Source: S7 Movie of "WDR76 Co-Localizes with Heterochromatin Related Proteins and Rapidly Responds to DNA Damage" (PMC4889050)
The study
The authors study WDR76, a poorly characterised human protein, in HEK293-derived cells. They look for its protein partners by affinity purification and use live imaging to examine where it is in the nucleus before and after laser-induced DNA damage.

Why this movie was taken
It compares WDR76 with CBX3, a human homologue of the heterochromatin protein HP1, in the same living cells. HEK293FRT cells stably express Halo-WDR76 (TMRDirect ligand, red, left panel) and transiently express CLIP-CBX3 (CLIP-Cell 505 ligand, green, middle panel); the right panel is the merge. Hoechst dye was added to sensitise the DNA, and a 405-nm laser was applied for about 5 s in a stripe of 1 x 9 µm centred in the nucleus. Where two cells are in view, the paper says they were not damaged simultaneously. Spinning disk microscope, about one image per second; printed clock 0.0 to 55.6 s. The exact laser times for each cell are not given. Scale bar 5 µm.

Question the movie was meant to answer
Does the distribution of WDR76 or of CBX3 in the nucleus change after laser damage, and if so where, when and how strongly for each?

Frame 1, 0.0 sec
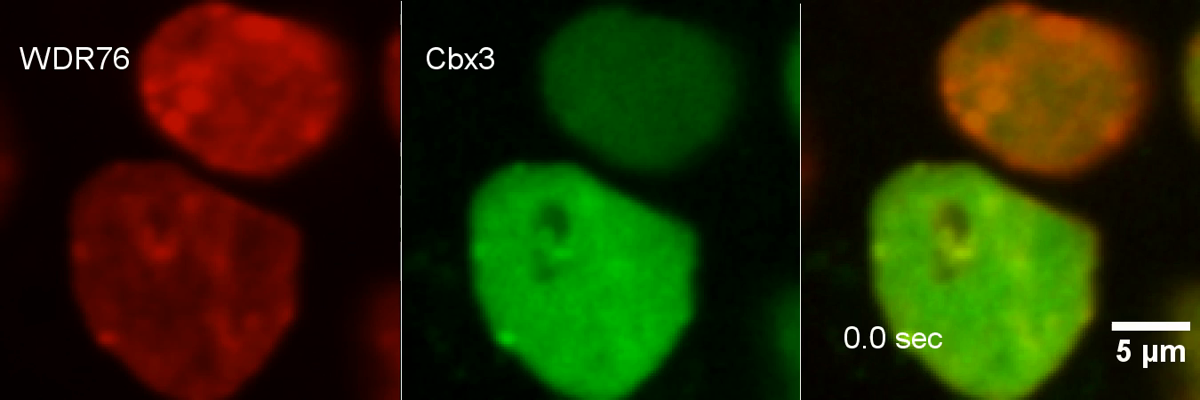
The two nuclei in view are living HEK293-derived cells, each holding two chromatin-associated proteins. CBX3 (HP1γ) is known to dock on H3K9-methylated histone tails through its chromodomain and to recruit partners through its chromoshadow domain, exchanging on and off chromatin within seconds. WDR76 is probably a WD40-propeller scaffold; its yeast relative Cmr1 binds damaged DNA. The 405-nm laser acting on Hoechst-loaded DNA should produce strand breaks and other lesions in a narrow stripe. Because both proteins are mobile, any change in their binding there could show within seconds as local gain or loss.

No stripe of either protein is visible yet, so this frame serves as the baseline. Both proteins are strongly nuclear. CBX3 spreads through the nucleoplasm of the larger nucleus but is depleted from two pockets, probably nucleoli. WDR76 is patchier, enriched along the nuclear edge and beside those pockets, where it overlaps CBX3 in places; this fits association with perinucleolar and peripheral heterochromatin, though no heterochromatin mark is shown. The smaller nucleus has more WDR76, in distinct patches, and much less CBX3, as expected from transient expression. Responses should therefore be judged against each nucleus's own starting level.

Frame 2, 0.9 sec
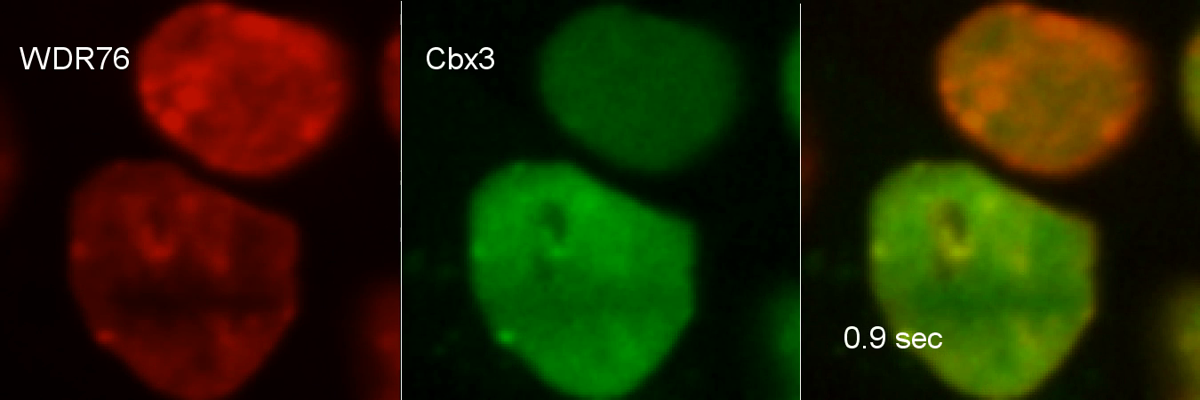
The larger nucleus has now been hit by the laser: a band across its middle, just below the probable nucleoli, has lost signal for both proteins, while the smaller nucleus looks essentially unchanged. Simultaneous loss of two unrelated tags along the laser path is most simply explained by the 405-nm light bleaching their dyes, so it does not yet show that either protein has left damaged chromatin.

The two losses differ in a way that may report mobility. WDR76 has a distinct dark band, with its perinucleolar and peripheral patches persisting outside it. CBX3 has a shallower, more diffuse band and has also dimmed through the rest of this nucleus. Probably CBX3 molecules exchanged through the stripe during the exposure, mixing bleached copies with unbleached ones, while more WDR76 stayed bound; differing dye sensitivity could also contribute. Neither protein has accumulated at the damage. Recovery merely to the surrounding level could be exchange, whereas rising above it would indicate recruitment.

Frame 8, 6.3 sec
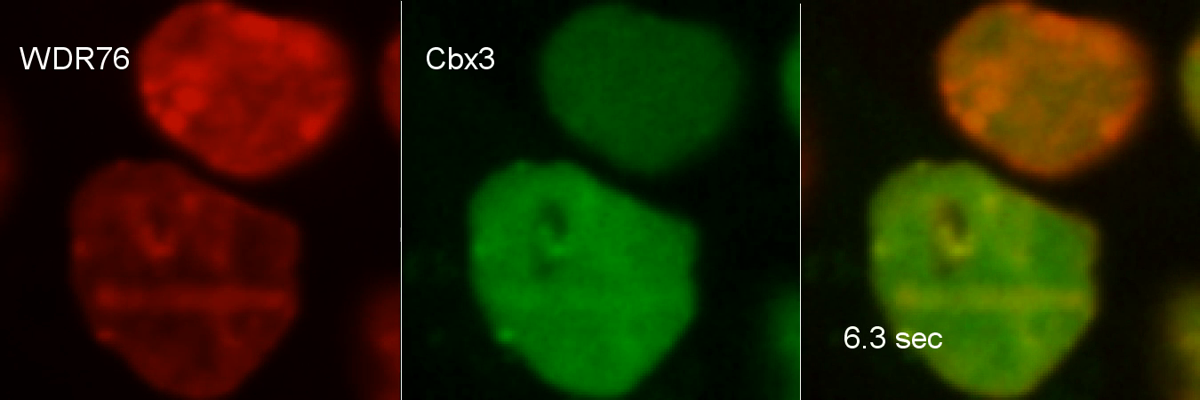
WDR76 is now being recruited to the damaged chromatin, with CBX3 following only weakly. In the struck nucleus, WDR76's bleached band refills to its pre-strike level relative to the surroundings by about 3 s, which exchange alone could explain. It then keeps rising without a break: a thin line stands about 24% above that level at 4.5 s and a sharp stripe about 80% above it at 6.3 s, approaching the perinucleolar patches. Bleaching recovery should not overshoot its surroundings, so WDR76 is probably gaining binding sites there and being captured from a mobile pool; WDR76 outside the stripe falls at the same time. The perinucleolar patches largely persist, and the smaller nucleus shows no stripe.

CBX3 evens out by about 3 to 4 s and then forms only a faint stripe at the same place, about 8% above its pre-strike level, fitting rapid mixing with modest retention. The step from 5.4 to 6.3 s is probably not a burst of binding: in sister movies of this study the same jump falls exactly when another cell is being struck, so the clock probably leaves out exposures of several seconds and true rates are slower than they look. In other work, PARP1-made ADP-ribose chains recruit many proteins this fast, but nothing here identifies the signal.

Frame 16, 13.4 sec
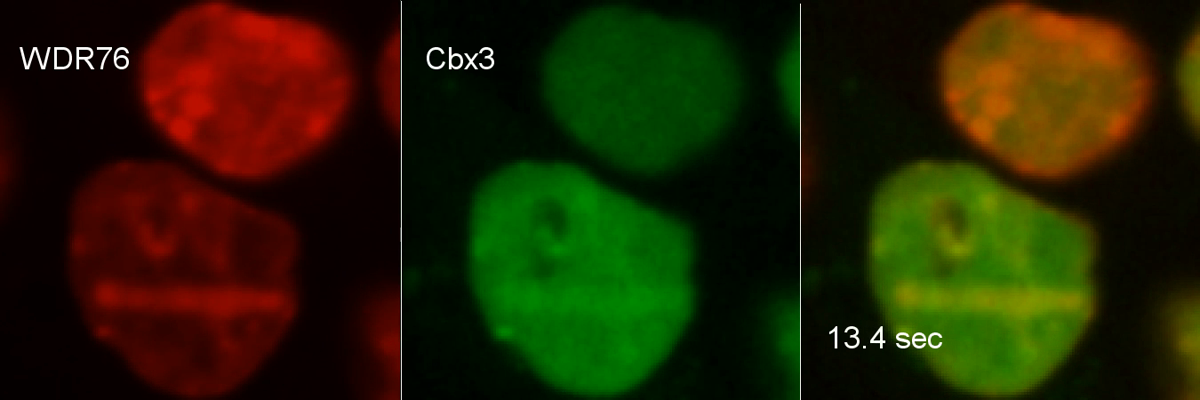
WDR76 keeps loading onto the damaged chromatin, so capture there still outpaces release. Its stripe strengthens from about 1.8 to 2.3 times its pre-strike level relative to the surroundings and now rivals or exceeds the perinucleolar patches, which supports recruitment rather than recovery from bleaching. Part of the rise comes as a step at about 11.7 s, which probably marks another pause the clock omits. The stripe stays on the laser path but widens from about 1.2 to 1.5 µm. This fits damaged chromatin relaxing, which is PARP1-dependent in other cells [PMC12913851], or binding that extends to the edges of the lesion; either way the signal is not spreading across the nucleus.

The perinucleolar ring keeps its shape but dims by about 7%, while nucleoplasm away from the stripe dims by about 10%. Because WDR76 does not fade in the unstruck nucleus, this is probably redistribution into the stripe, mainly from the nucleoplasm with some exchange from the patches.

CBX3 enrichment along the same line grows slightly, from about 8% to 16%, with most still spread through the nucleoplasm. Few extra CBX3 molecules are probably retained relative to its large pool. The unstruck neighbour keeps its WDR76 patches and forms no stripe, so the response is local to the irradiated nucleus.

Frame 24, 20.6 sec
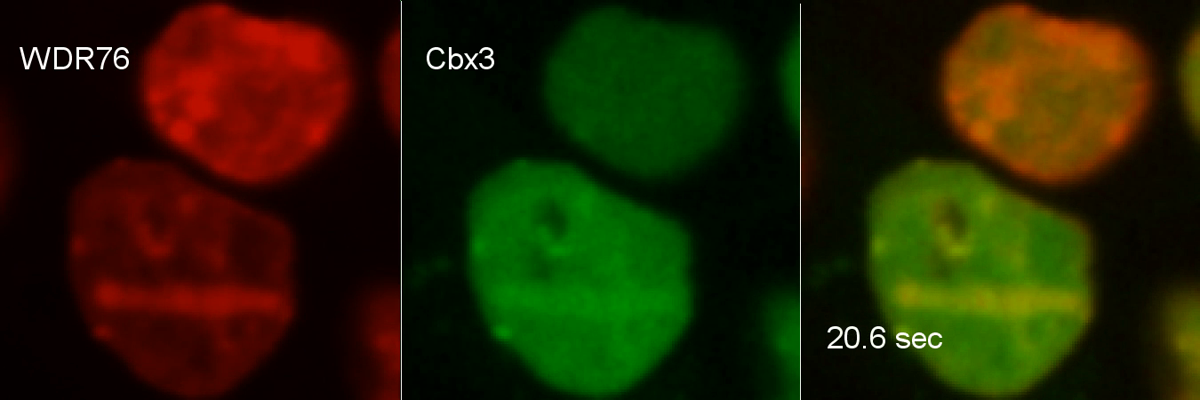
WDR76 at the damaged chromatin has probably reached a near-steady level, with arrivals roughly balancing departures. Its stripe stays the struck nucleus's strongest WDR76 structure but barely strengthens now, so the fast loading phase seems to be over. WDR76 away from the stripe has fallen by roughly a fifth since the strike and has now almost stopped falling. A plateau could mean that the binding sites are nearly filled, that the free pool has run down, or that bound molecules are exchanging at equilibrium; without bleaching the stripe itself, these cannot be separated. WDR76 in the unstruck nucleus does not fade, so imaging bleaching is unlikely to be hiding continued loading.

The stripe widens little further and does not break up, which suggests that the damaged chromatin, or a mark on it, stays in place over these seconds. WDR76 also remains around the probable nucleolus, so damage has not emptied its original sites.

CBX3 holds only its faint enrichment along the same line and does not catch up with WDR76. The neighbour still forms no stripe, consistent with its not yet having been irradiated.

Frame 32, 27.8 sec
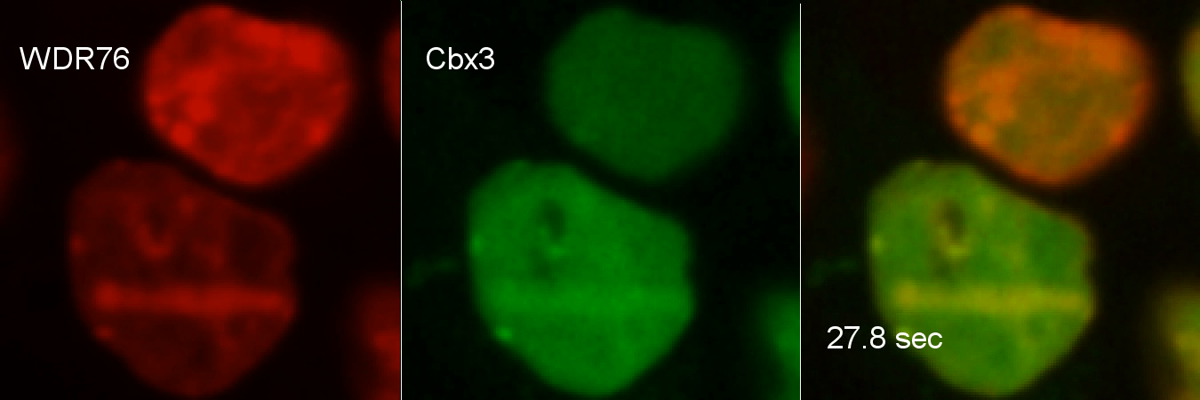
WDR76 stays at its plateau on the damaged chromatin, with no visible net gain or loss in the struck nucleus over these 7 s. This strengthens the steady-state reading: its binding sites or retention signal persist, and any release is matched by rebinding. Whether individual molecules stay put or keep exchanging remains unresolved.

WDR76 is not spread evenly along the stripe. A denser spot near one end keeps its place, so the underlying chromatin is probably held in position while the proteins bind it. That stretch of chromatin was already about 20% richer in WDR76 than its neighbour along the path before the strike, and it keeps a similar excess now, so the spot probably marks a WDR76-rich site rather than extra lesions, though the frames show no lesion marker.

CBX3 keeps its faint, broad enrichment on the same line without clearly building further, so its weak response is not simply a late version of WDR76's. WDR76 still rims the probable nucleolus, and the neighbouring nucleus still shows no stripe.

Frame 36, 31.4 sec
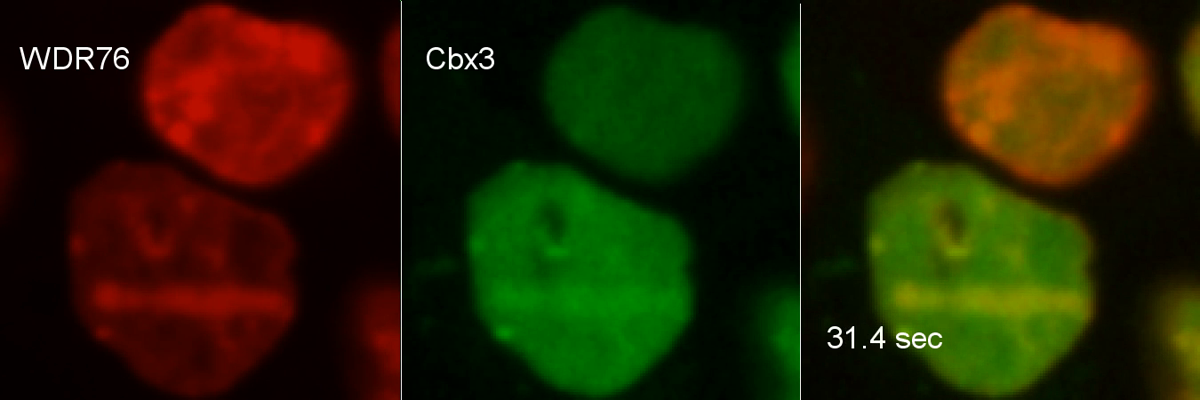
WDR76 and CBX3 both hold steady over these 3.6 s, with no change beyond frame-to-frame flicker. WDR76's stripe nearly keeps its strength, width and position on the damaged chromatin, so whatever retains it is still active and neither spreading nor being cleared on this timescale. CBX3 stays only faintly enriched along the same line.

The dense WDR76 spot near one end of the stripe has no matching CBX3 peak, and had none before the strike, whereas the two proteins do coincide at the edge of the probable nucleolus. The spot is therefore probably not simply compact, HP1-rich chromatin. Its WDR76 excess over the neighbouring stretch is about what it was before damage, so a site that binds WDR76 independently of CBX3 fits better than a local excess of lesions, though CBX3's high nucleoplasmic level could mask a small peak. WDR76 probably does not need matching amounts of CBX3 to load there. The neighbouring nucleus still forms no stripe.

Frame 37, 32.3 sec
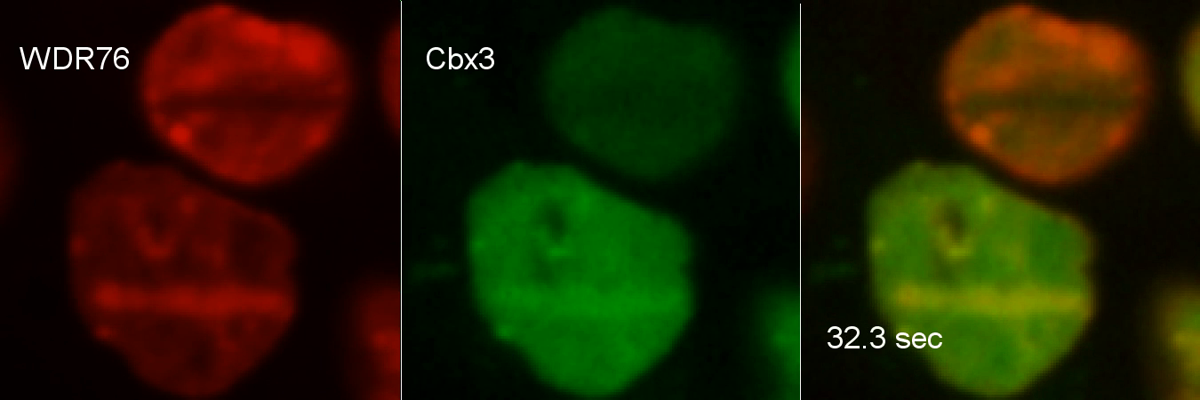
The second nucleus has now been irradiated, so its WDR76 is at the bleached stage the first nucleus showed at 0.9 s. A dark WDR76 band crosses its middle, and a bright WDR76 patch lying in the laser path has largely vanished while a peripheral patch just outside it persists. This most likely reflects dye bleaching, not WDR76 leaving damaged chromatin. WDR76 also dims somewhat through the rest of this nucleus, suggesting that a mobile fraction passed through the beam while the remaining patches held more slowly exchanging molecules.

CBX3 dims by nearly a third across the whole second nucleus and shows only a shallow band, about 12% deep against about 30% for WDR76, again fitting faster mixing during an exposure whose roughly 5 s the clock probably skips. Neither protein has accumulated there yet.

The first nucleus keeps its strong WDR76 stripe and faint CBX3 line, so damage in the neighbour has no visible effect on it. The second nucleus now offers a repeat test of recruitment, starting with more WDR76 and less CBX3.

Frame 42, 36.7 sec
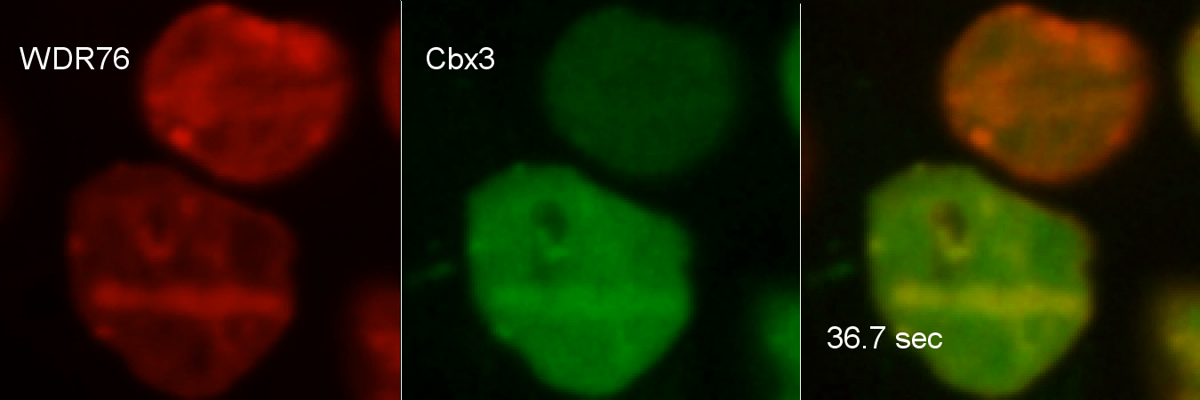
In the second nucleus, WDR76 refills the bleached chromatin and then begins to accumulate there. Most of the dark band disappears within the first second, by 33.2 s, so a large share of WDR76 here is mobile enough to replace bleached copies almost at once. The rise then continues steadily rather than stopping at the surrounding level: a faint WDR76 line is present by 35.0 to 35.8 s and stands about 20% above the nucleoplasm beside it at 36.7 s. That exceeds what bleaching recovery predicts, on a time course close to the first nucleus's. Because the gain runs on smoothly from the refilling, nothing here shows a delay before capture sites form. The line is still weaker than the peripheral patches; these persist, with one dimming slightly, so they are unlikely to be its main source.

CBX3 in this nucleus shows a hint of a line by 35.8 to 36.7 s, about 9% above its pre-strike level, which its low expression makes hard to see. The first nucleus holds its WDR76 stripe and weak CBX3 enrichment, so retention there continues.

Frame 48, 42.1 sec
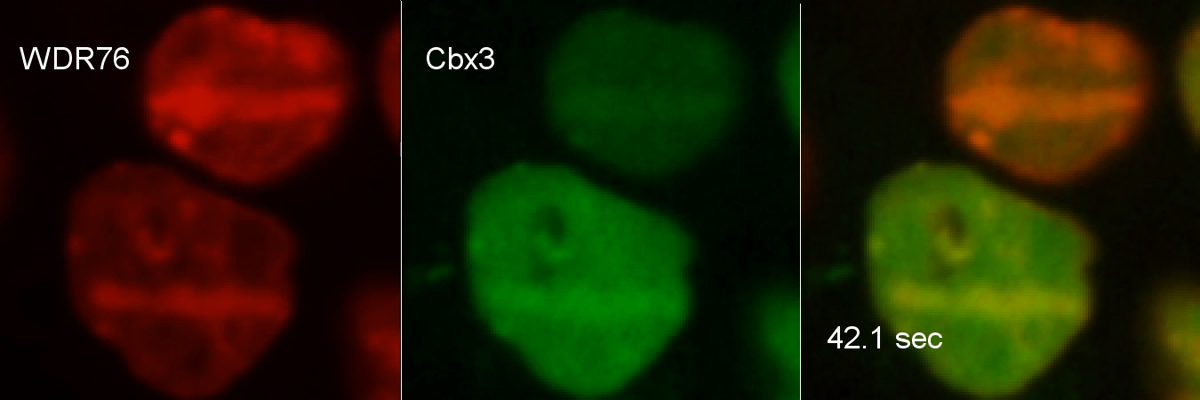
WDR76 is now clearly recruited to damaged chromatin in the second nucleus, repeating the first nucleus's response. The faint line keeps rising to 37.6 s, becomes a strong stripe by 38.5 s, and then strengthens only slightly. It now exceeds the nucleoplasm beside it by about half, so capture at the lesions, or at a mark made there, explains it better than recovery from bleaching. A similar jump came about 5 to 6 s after the first nucleus's bleached frame. An unrecorded pause at the same point in each sequence is the likelier cause, since sister movies show such jumps exactly when another cell is struck; a shared biological delay is not needed, as accumulation was already under way before each jump.

WDR76 is densest in a broad region toward one end of the stripe, where a WDR76-rich patch lay before the strike. This may be that site refilling as well as new recruitment. The nearby peripheral spot persists, while other patches and the nucleoplasm away from the stripe dim modestly, so the mobile pool is probably the main source with some contribution from the patches.

CBX3 now forms a clearer faint line there too, about 20% above its pre-strike level, confirming a weak response even at low expression. The first nucleus retains both stripes.

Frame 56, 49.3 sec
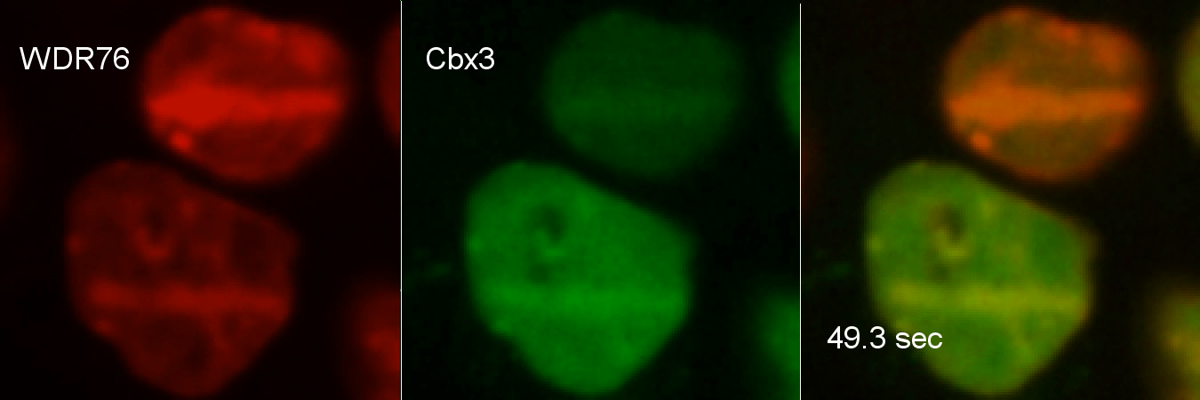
WDR76 makes a further small gain on the damaged chromatin of the second nucleus, nearly all of it in one step at about 45.7 s, with little change on either side. Another pause omitted from the clock probably explains the step, so the true rise may have been gradual. The gain is clearest along the arm away from the dense region; the dense region has reached the display maximum, so the stripe may look more even than it is. That arm had little WDR76 patch to refill, so its gain is best explained by new capture. Nucleoplasm farther from the stripe and several peripheral patches dim by about 4 to 8%, consistent with both supplying it.

In the first nucleus, WDR76's stripe keeps its place and width but loses about 5% of its signal, while the nucleoplasm around it does not fade and even brightens slightly. Some WDR76 is therefore probably being released there, rather than merely bleached.

CBX3 stays only faintly enriched along both lines. It gains a little in the second nucleus and does not fall with WDR76 in the first, so the two responses remain unequal in both nuclei and may end on different schedules.

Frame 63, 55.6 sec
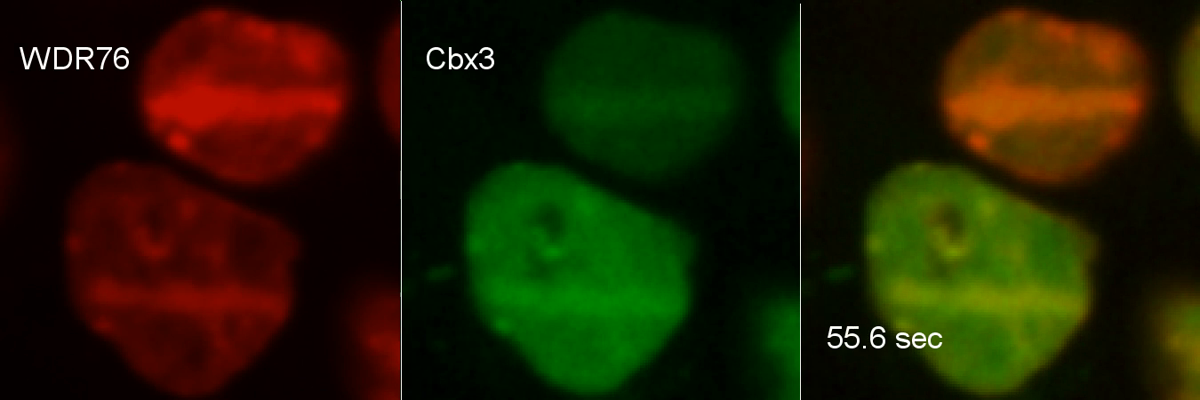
WDR76 is now near steady state on the damaged chromatin of both nuclei. In the second nucleus its stripe has stopped strengthening over these 6 s, standing about 80% above its pre-strike level relative to the surroundings. Most of the gain there was complete about 13 s of clock time after its bleached frame, much as in the first nucleus, which suggests similar capture kinetics despite different WDR76 levels, although unrecorded pauses leave the true times uncertain.

The first nucleus keeps its WDR76 stripe about 55 s after its own bleached frame, so the lesions or the mark holding WDR76 have not been fully cleared. The stripe's excess is about a quarter below its peak near 22 s, however, and the nucleoplasm around it is slightly brighter, so net release or a loosening of retention has probably begun. The stripe is also broader, about 1.7 µm. WDR76 still rims the probable nucleolus, so recruitment adds a site without emptying the old ones.

CBX3 remains weakly enriched along both lines, by about a quarter over its pre-strike level, with most of it still nucleoplasmic. In the first nucleus it has not declined as WDR76 has, so the two are probably held by partly different means. Co-localisation alone does not show that they bind each other there.

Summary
WDR76 and CBX3 are mobile nuclear proteins whose local levels reflect binding and release on chromatin. At 0.0 s CBX3 is mostly nucleoplasmic, while WDR76 also sits in peripheral and probable perinucleolar patches. By 0.9 s the laser has struck the larger nucleus, and both proteins lose signal along its path, most likely through dye bleaching. WDR76 refills the band by about 3 s, forms a line by 4.5 s and a clear stripe by 6.3 s, strengthens to 13.4 s and levels off by about 20 s, while WDR76 elsewhere in that nucleus falls by roughly a fifth. CBX3 gains only a weak line at the same place. The second nucleus is struck by 32.3 s and repeats the sequence: a faint WDR76 line by 35.8 s, a strong stripe by 38.5 s and a plateau by about 46 s. WDR76 therefore probably moves from a mobile pool, with some help from its patches, onto the lesions or a mark near them. The first WDR76 stripe persists to the end but weakens after about 22 s, probably through slight net release, while CBX3's does not.

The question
Yes, both distributions change, locally and unequally. Relative to surroundings and to its pre-strike level, WDR76 on the laser path rises to about 2.3-fold in the first nucleus (13.4 to 20.6 s), ending near 2-fold, and to about 1.8-fold in the second (45.7 to 55.6 s). CBX3 rises by only about 16% (13.4 s) to 25% (55.6 s) and stays mostly nucleoplasmic. The unstruck neighbour, which forms no stripe and whose WDR76 does not fade up to 31.4 s, serves as an internal control.

The movie answers where and relative strength clearly, but timing only partly: pulse times are not given, and the clock probably omits exposures of several seconds, including strikes on cells out of view. Display values from two nuclei, clipped where WDR76 is densest, cannot establish typical strength, and overlap does not show interaction.

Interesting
1. WDR76 and CBX3 part company late in the first nucleus: WDR76's stripe excess falls by about a quarter from 22 to 55.6 s while the surrounding nucleoplasm brightens slightly, and CBX3's enrichment creeps up. The two may be retained by different marks. Moderate confidence in the divergence, low in its cause. Test: longer imaging with true timestamps, bleaching the stripe to measure residence times, and PARP or PARG inhibition.

2. WDR76 supply seems shared: during loading (0.9 to 20.6 s) nucleoplasm and perinucleolar rim both dim by about 14 to 25%, yet the rim keeps its shape. The plateau could therefore reflect a depleted pool as well as filled sites. Moderate confidence, since focus shifts could mimic small losses. Test: photoactivate rim or nucleoplasmic WDR76, then damage and trace which pool arrives; vary expression.

3. WDR76 loads unevenly, following where it sat before: the dense spot near one end of the first stripe (13.4 to 31.4 s) and the broad dense region of the second (42.1 s) were richer in WDR76 before the strike, and the spot lacks a CBX3 peak. Existing WDR76 sites may add to damage-made ones. Moderate confidence. Test: co-image a lesion marker and histone density, and vary stripe position.

